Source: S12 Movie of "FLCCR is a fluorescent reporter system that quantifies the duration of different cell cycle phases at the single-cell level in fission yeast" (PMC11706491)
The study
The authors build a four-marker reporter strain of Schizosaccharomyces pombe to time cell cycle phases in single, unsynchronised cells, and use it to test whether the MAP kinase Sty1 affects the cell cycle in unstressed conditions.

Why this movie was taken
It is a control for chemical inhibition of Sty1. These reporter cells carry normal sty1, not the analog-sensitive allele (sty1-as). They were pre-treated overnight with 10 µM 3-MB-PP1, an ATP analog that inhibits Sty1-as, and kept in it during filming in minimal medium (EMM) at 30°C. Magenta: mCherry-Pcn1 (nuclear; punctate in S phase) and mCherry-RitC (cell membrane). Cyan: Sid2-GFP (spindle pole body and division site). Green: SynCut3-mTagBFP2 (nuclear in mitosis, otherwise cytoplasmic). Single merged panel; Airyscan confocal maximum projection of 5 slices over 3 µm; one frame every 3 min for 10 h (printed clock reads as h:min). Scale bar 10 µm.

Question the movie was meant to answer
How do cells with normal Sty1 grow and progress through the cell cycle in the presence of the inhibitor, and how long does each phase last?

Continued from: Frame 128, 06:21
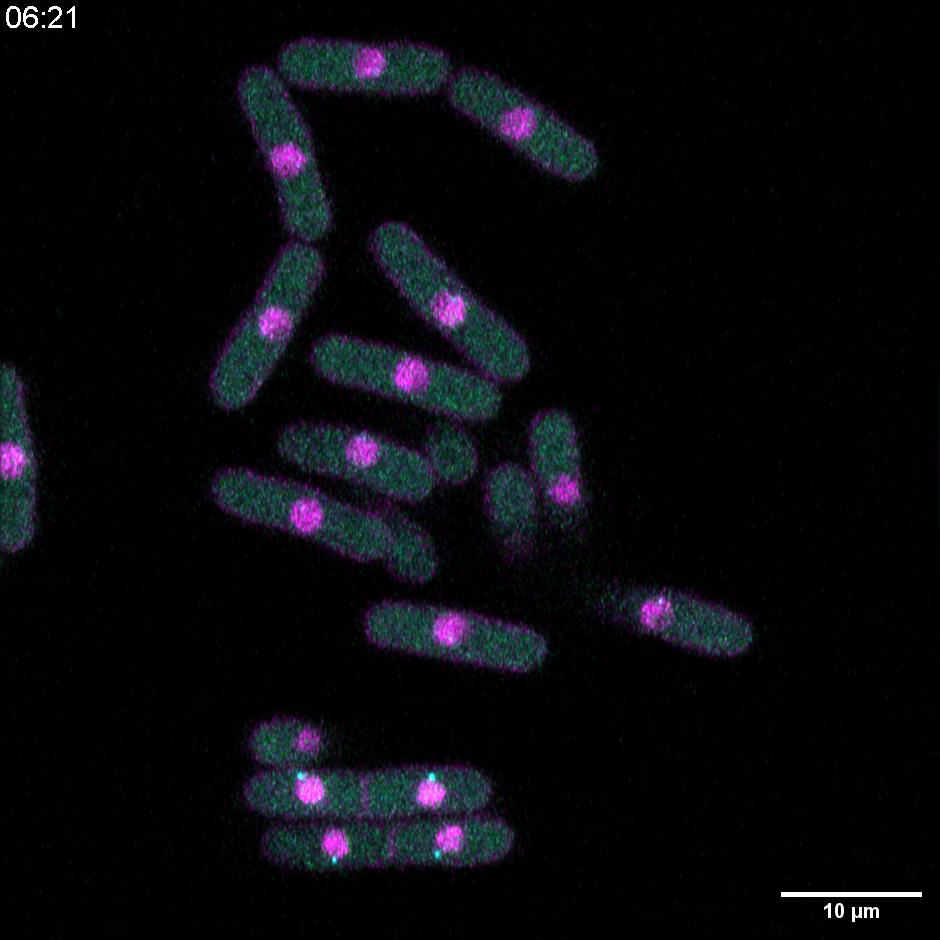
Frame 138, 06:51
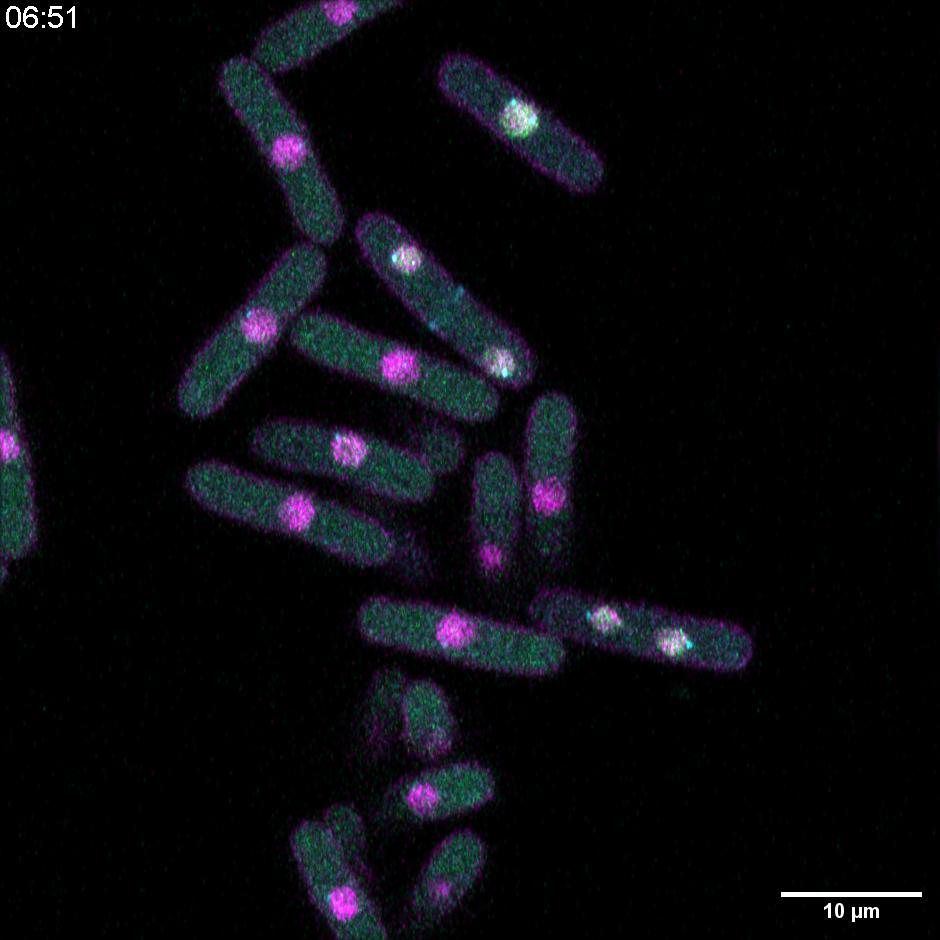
Three more cells enter mitosis while the lowest pairs finish separating. In the longest central cell, now about 17 µm, active Cdk1 presumably drives SynCut3 into the nucleus from 06:27–06:30, visibly depleting the cytoplasm by 06:36. The spindle stretches the nucleus by 06:42 and holds its halves 10 µm apart by 06:51. Sid2 is arriving at the division site as two cortical spots, probably the edges of a contractile ring, while SynCut3 is still nuclear. The tilted neighbour has levelled; it has two Sid2-marked poles by 06:42 and early-anaphase nuclei at 06:51. One uppermost daughter, about 15 µm, is still before anaphase.

That daughter re-enters mitosis only about 1 h 30 min after its mother's septation, and the longest central cell reaches anaphase only about 2 h after its mother did. These shorter intervals argue against cumulative drug delay; longer mothers may have given larger newborns that reach division size sooner.

The lowest pairs separate between 06:27 and 06:36, about 30 min after Sid2 arrival, then tilt away.

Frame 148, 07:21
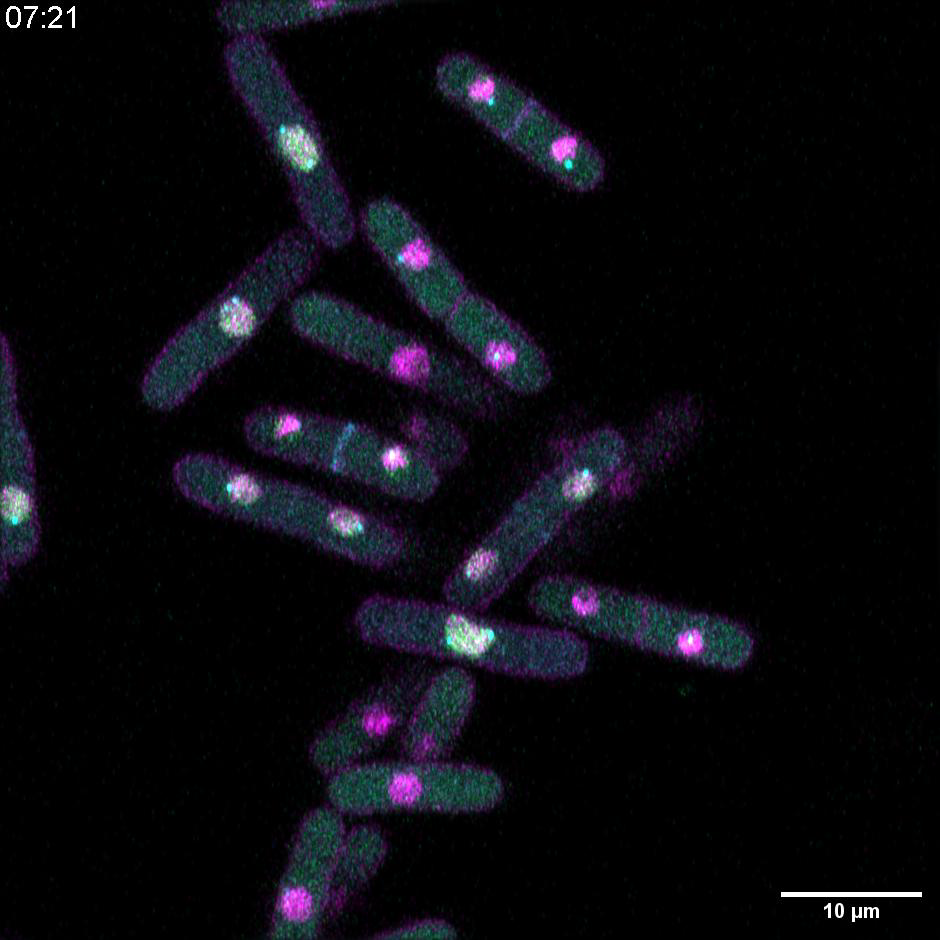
At least six more cells enter mitosis within about half an hour, so inhibitor-treated cells keep committing to division around 16–18 µm, although one central cell commits at only about 14 µm. This shorter cell leads: SynCut3 fills its nucleus by 06:57, the spindle stretches that nucleus at 07:06, and by 07:12 the nuclei are apart and Sid2 is appearing at the division site. SynCut3 is largely gone from its nuclei by 07:21. Two neighbours reach late anaphase by then, while the lower central cell is only starting to stretch its nucleus and the two upper-left cells have just accumulated SynCut3. The staggering suggests each cell triggers Cdk1 individually.

The three earlier cells exit mitosis. Sid2 leaves the longest central cell's division site by 07:12, after roughly 15–20 min, and RitC marks septal membrane in all three by 07:21. Their Pcn1 is compact and uneven, possibly early S phase, but foci remain unresolved.

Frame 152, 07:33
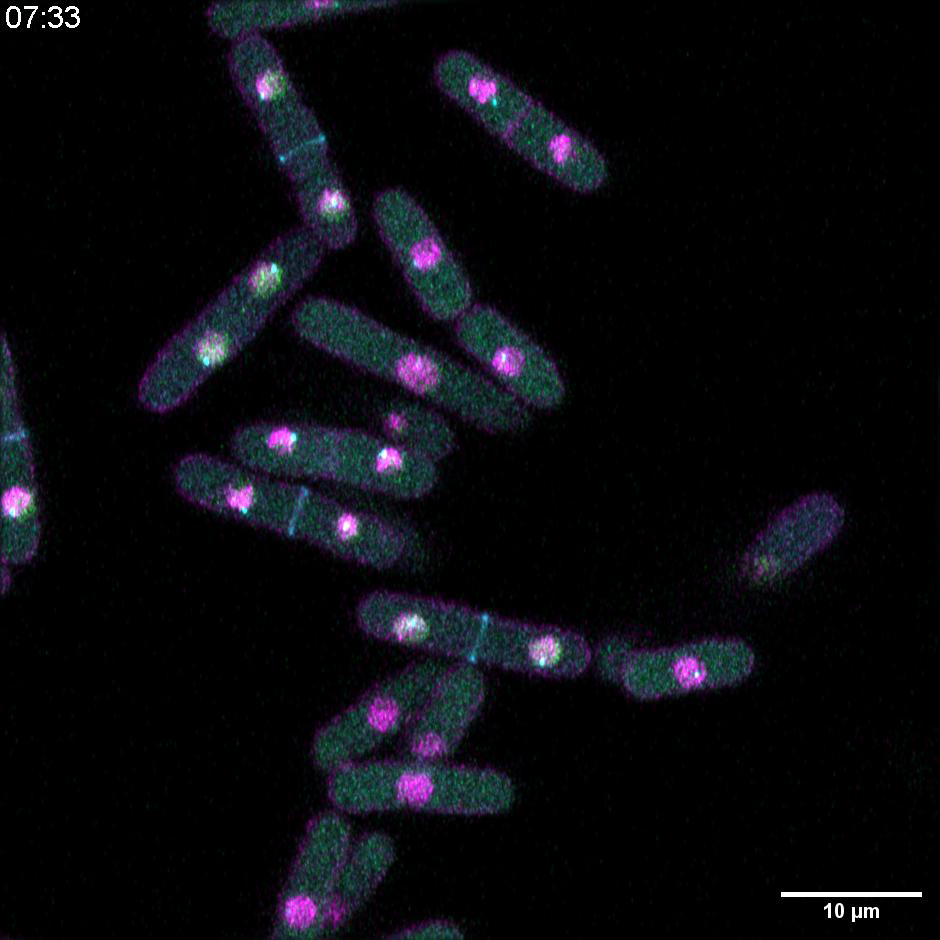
The three cells just entering division at 07:21 complete anaphase within minutes, while cells ahead of them pass into mitotic exit. In the lower central and upper-left cells, the spindle stretches the SynCut3-filled nucleus at 07:24, parts it by 07:27 and leaves nuclei about 10 µm apart in the lower central one. Sid2 marks both division sites by 07:30, while SynCut3 is still nuclear. The second upper-left cell runs about 6 min later, so Sid2 recruitment closely follows each cell's own anaphase.

The short central cell loses division-site Sid2 by 07:33, after about 20 min. Its neighbour keeps Sid2 there while SynCut3 leaves the nuclei.

Two septated pairs hinge apart by 07:27, probably because turgor rounds the new ends as septum digestion frees them. The tilted cell, whose Sid2 had just reached its middle, is displaced at the same moment and leaves focus, so its cytokinesis is untracked. In the still-joined uppermost pair Pcn1 is lobed, compatible with S phase but also with nucleolar exclusion.

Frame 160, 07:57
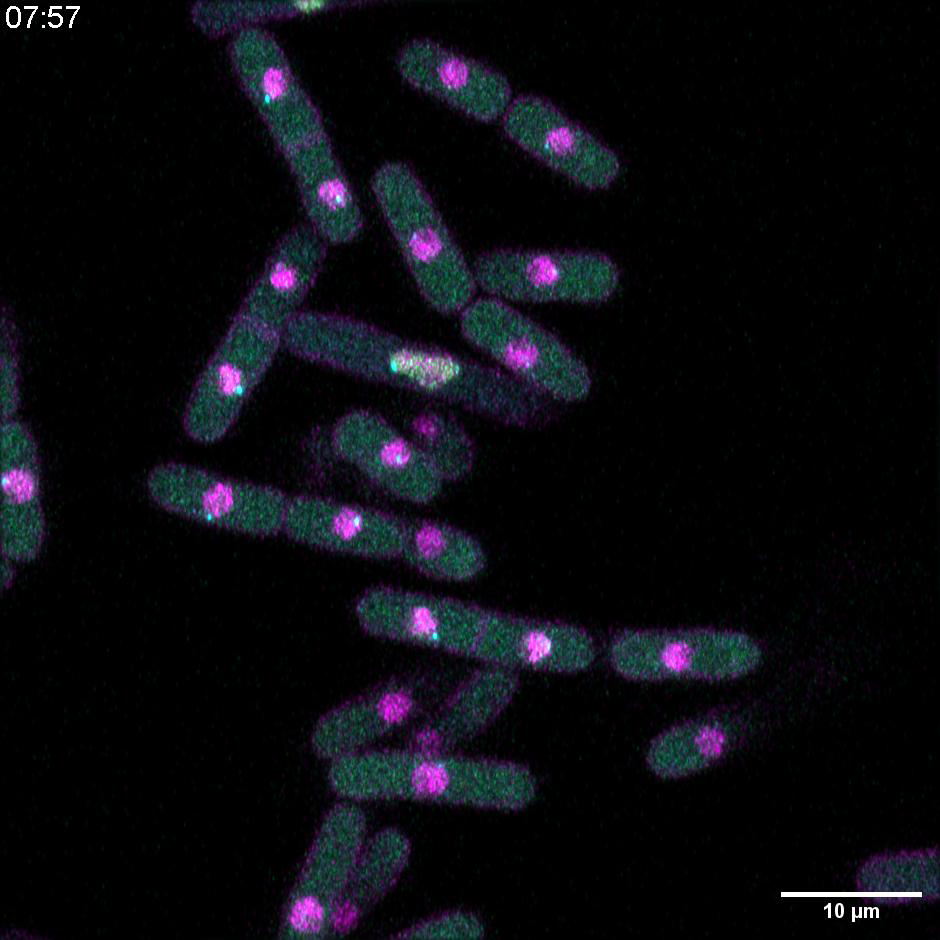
The three divisions that had just completed anaphase exit mitosis and build septa on much the same schedule, while another long central cell starts its own mitosis. In the lower central and first upper-left cells, Sid2 fades from the division site by 07:45–07:48, after about 15 min. The second upper-left cell follows: its Sid2 ring is clear at 07:42 and spent by 07:54–07:57. SynCut3 leaves all these nuclei, and RitC marks new septal membrane.

The long central cell, about 18 µm, has slightly nuclear SynCut3 by 07:42–07:45 and strong accumulation at 07:48, presumably as Cdk1 activity climbs; by 07:57 the spindle stretches its nucleus between two Sid2-marked poles.

The uppermost pair separates by 07:42. In its better-placed daughter the lobed Pcn1 breaks into bright patches from about 07:33 and is nearly even by 07:57, repeating the sequence seen after earlier divisions. The patches favour S phase ending over nuclear remodelling alone. The short central pair parts by 07:48, about 35 min after Sid2 arrival. Nothing indicates drug-induced arrest.

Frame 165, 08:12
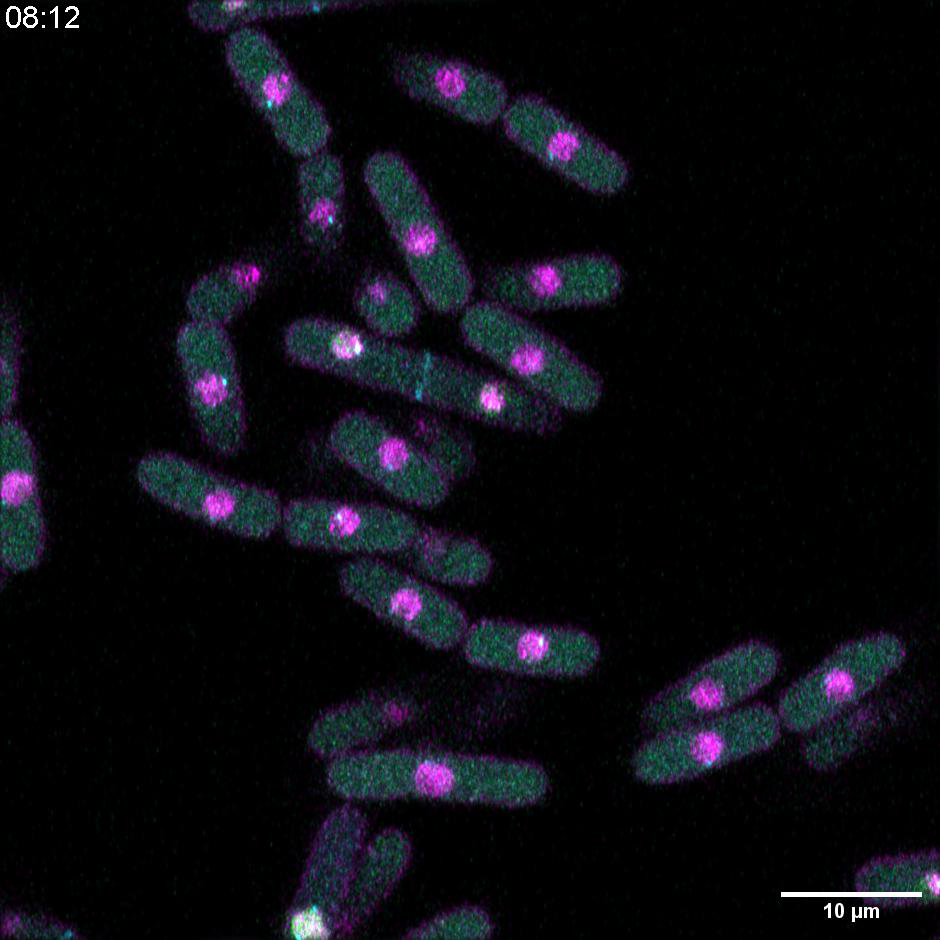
The long central cell runs from spindle elongation into late mitosis, while earlier divisions end in daughter separation. Its spindle takes the nuclei from just parted at 08:00 to about 9 µm apart at 08:03, with Sid2 on the outward-facing poles. Sid2 appears at the division site by 08:06, about 6 min after the nuclei part, and spans it at 08:09–08:12. SynCut3 is now leaving the nuclei, presumably as Cdk1 activity falls.

At the lower edge, another cell enters mitosis, its nucleus gaining SynCut3 from about 08:03 and its cytoplasm visibly depleted by 08:12.

The lower central and both upper-left pairs hinge apart by about 08:03, roughly 30 min after Sid2 arrival, so this step also keeps pace in 3-MB-PP1. Pcn1 becomes rounder and more even in the better-focused newborns, repeating the uppermost pair's change, but S phase remains only probable. The four cells newly grouped at the right arrive by abrupt displacement, not division.

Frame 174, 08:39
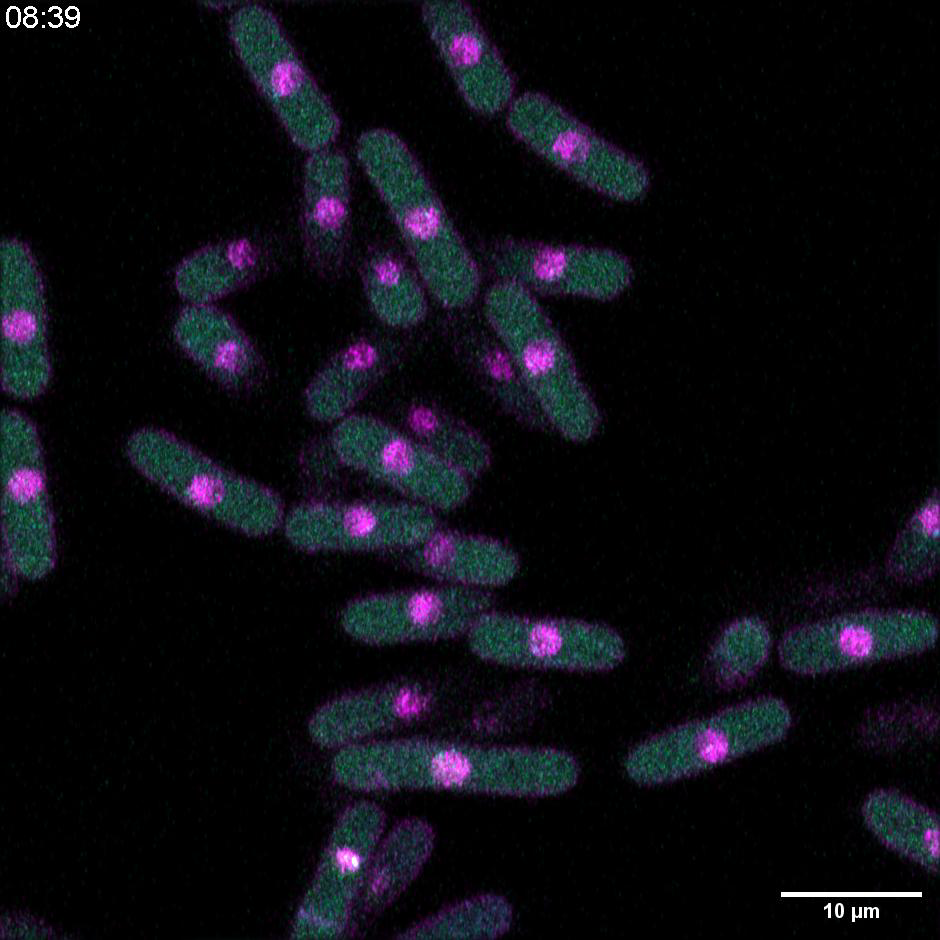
The long central cell finishes dividing on the same schedule as its relatives, so even the last step of the cycle still shows no delay in 3-MB-PP1. Division-site Sid2 fades from 08:18 and is gone by 08:24, after about 15 min, while SynCut3 drains from both nuclei, presumably as Cdk1 activity stays low. RitC marks the new septal membrane by 08:30, and the daughters hinge apart by 08:36, about 30 min after Sid2 arrived. Both then tilt, so their dimmer markers at 08:39 are not protein loss.

The cell at the lower edge passes through anaphase between about 08:15 and 08:21: its stretched nucleus parts and the visible half moves toward the cell end. Sid2 appears at the division site as two cortical spots at 08:24, spans it by 08:33 and weakens by 08:39. Its partner nucleus is outside the field.

The lowest long cell has grown from about 15.5 to 17 µm, and its nucleus now looks slightly richer in SynCut3, possibly the start of mitotic entry. Most others lengthen with cytoplasmic SynCut3, and the better-focused newborns that separated by 08:03 now have even Pcn1, fitting G2.

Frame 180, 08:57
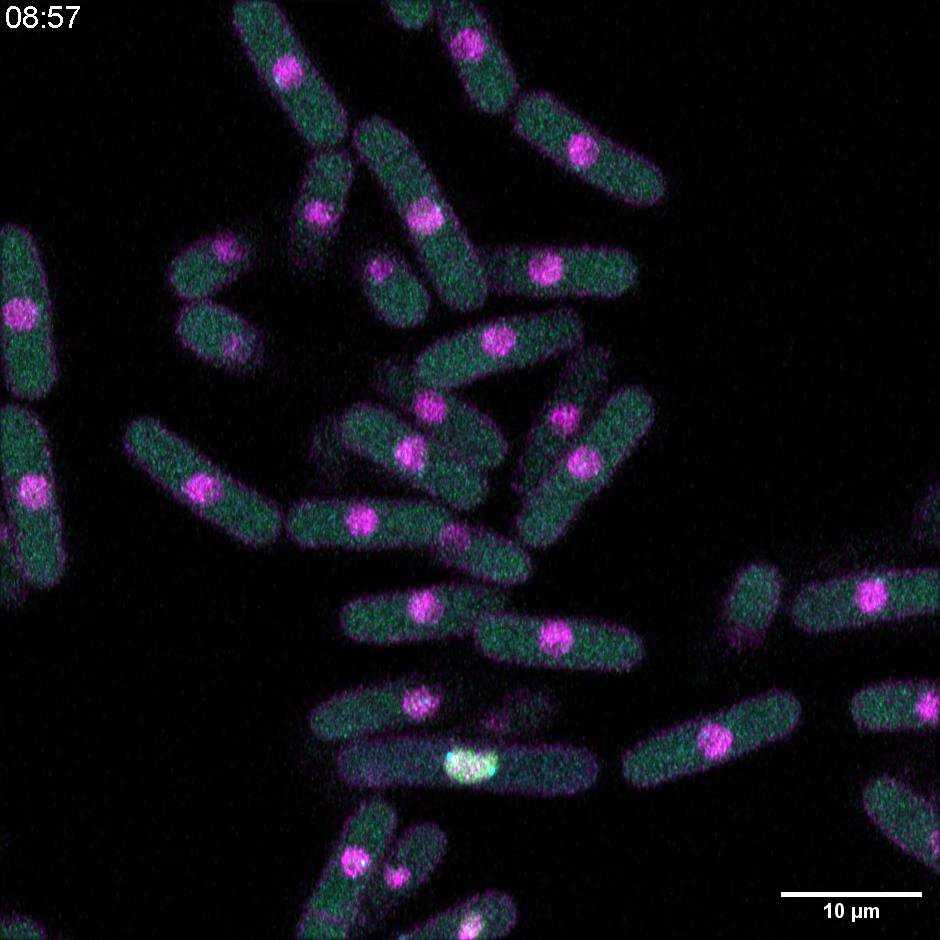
The lowest long cell commits to mitosis, confirming that the faint nuclear SynCut3 at 08:39 was an early sign of entry. SynCut3 rises in its nucleus by 08:45 and is strong by 08:48–08:51 as the cytoplasm is depleted, presumably because Cdk1 becomes fully active. By 08:57 a short spindle is evidently stretching the nucleus between two Sid2-marked poles. The cell is now about 18 µm long, so the slow lead-in and quick commitment seen in relatives recur in 3-MB-PP1.

At the lower edge, the cell in which Sid2 was fading now has RitC-marked septal membrane and cytoplasmic SynCut3, while its Pcn1 is still packed into part of the nucleus until about 08:54, probably S phase. Its two neighbours were probably already mitotic at 08:39, with SynCut3-poor cytoplasm. SynCut3-rich nuclei come into view near their ends by 08:45–08:51, and the cytoplasm recovers by 08:57, fitting mitotic exit.

The newly separated central daughters swing and level into focus by 08:45; this is displacement, not division. Most other cells remain in interphase.

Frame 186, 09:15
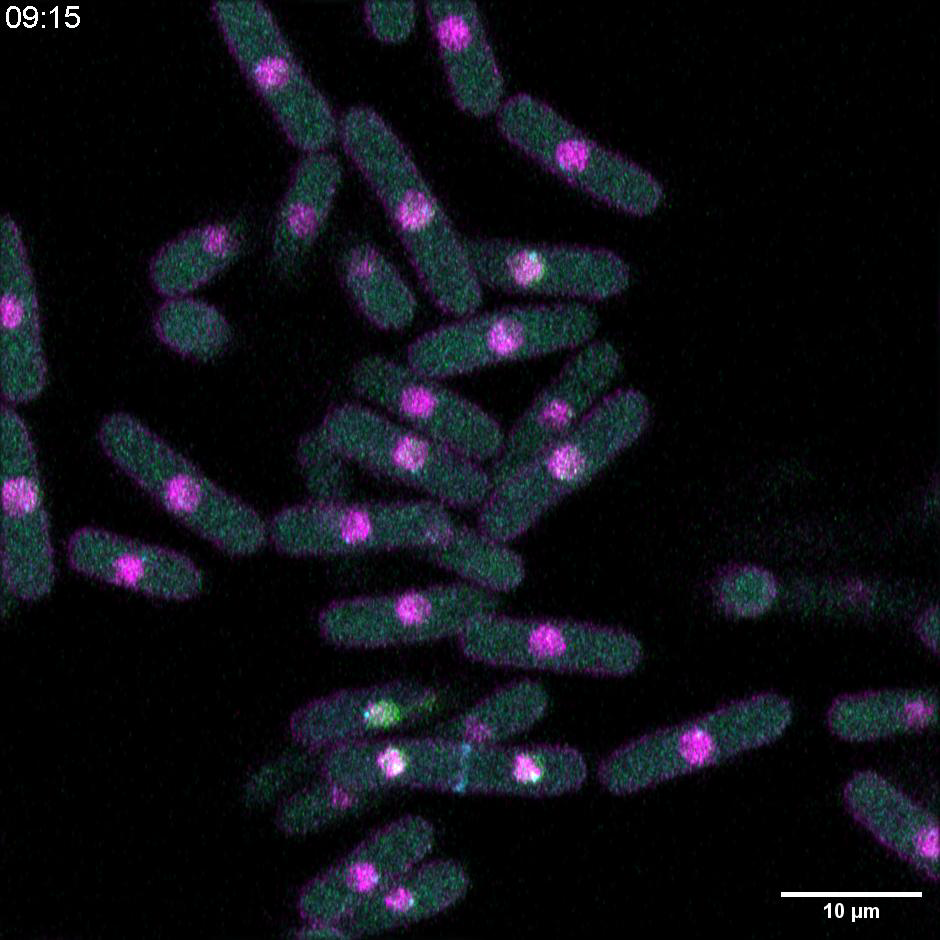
The lowest long cell goes through anaphase and starts cytokinesis on the same schedule as its relatives. The spindle elongates at 09:00 and parts the nuclei by 09:03, with Sid2 on the outward-facing poles; they are about 10 µm apart by 09:06. Sid2 spans the division site from 09:09, about 6 min after the nuclei part, and is still there at 09:15. Both nuclei retain some SynCut3 while the cytoplasm brightens, so Cdk1 activity is probably falling.

The shorter cell beside it also enters mitosis: its nucleus is SynCut3-rich by 09:03, and by 09:15 a SynCut3-bright extension reaches toward its tilted end, probably anaphase stretching out of focus. Several central cells, clearest in the diagonal one and the one near the top, show modestly raised nuclear SynCut3, suggesting the slow lead-in to mitosis.

At the lower edge, the septated pair swings abruptly by 09:00, probably as the daughters separate, about 35 min after Sid2 arrival. The isolated cell appearing at the left by 09:12 has drifted in.

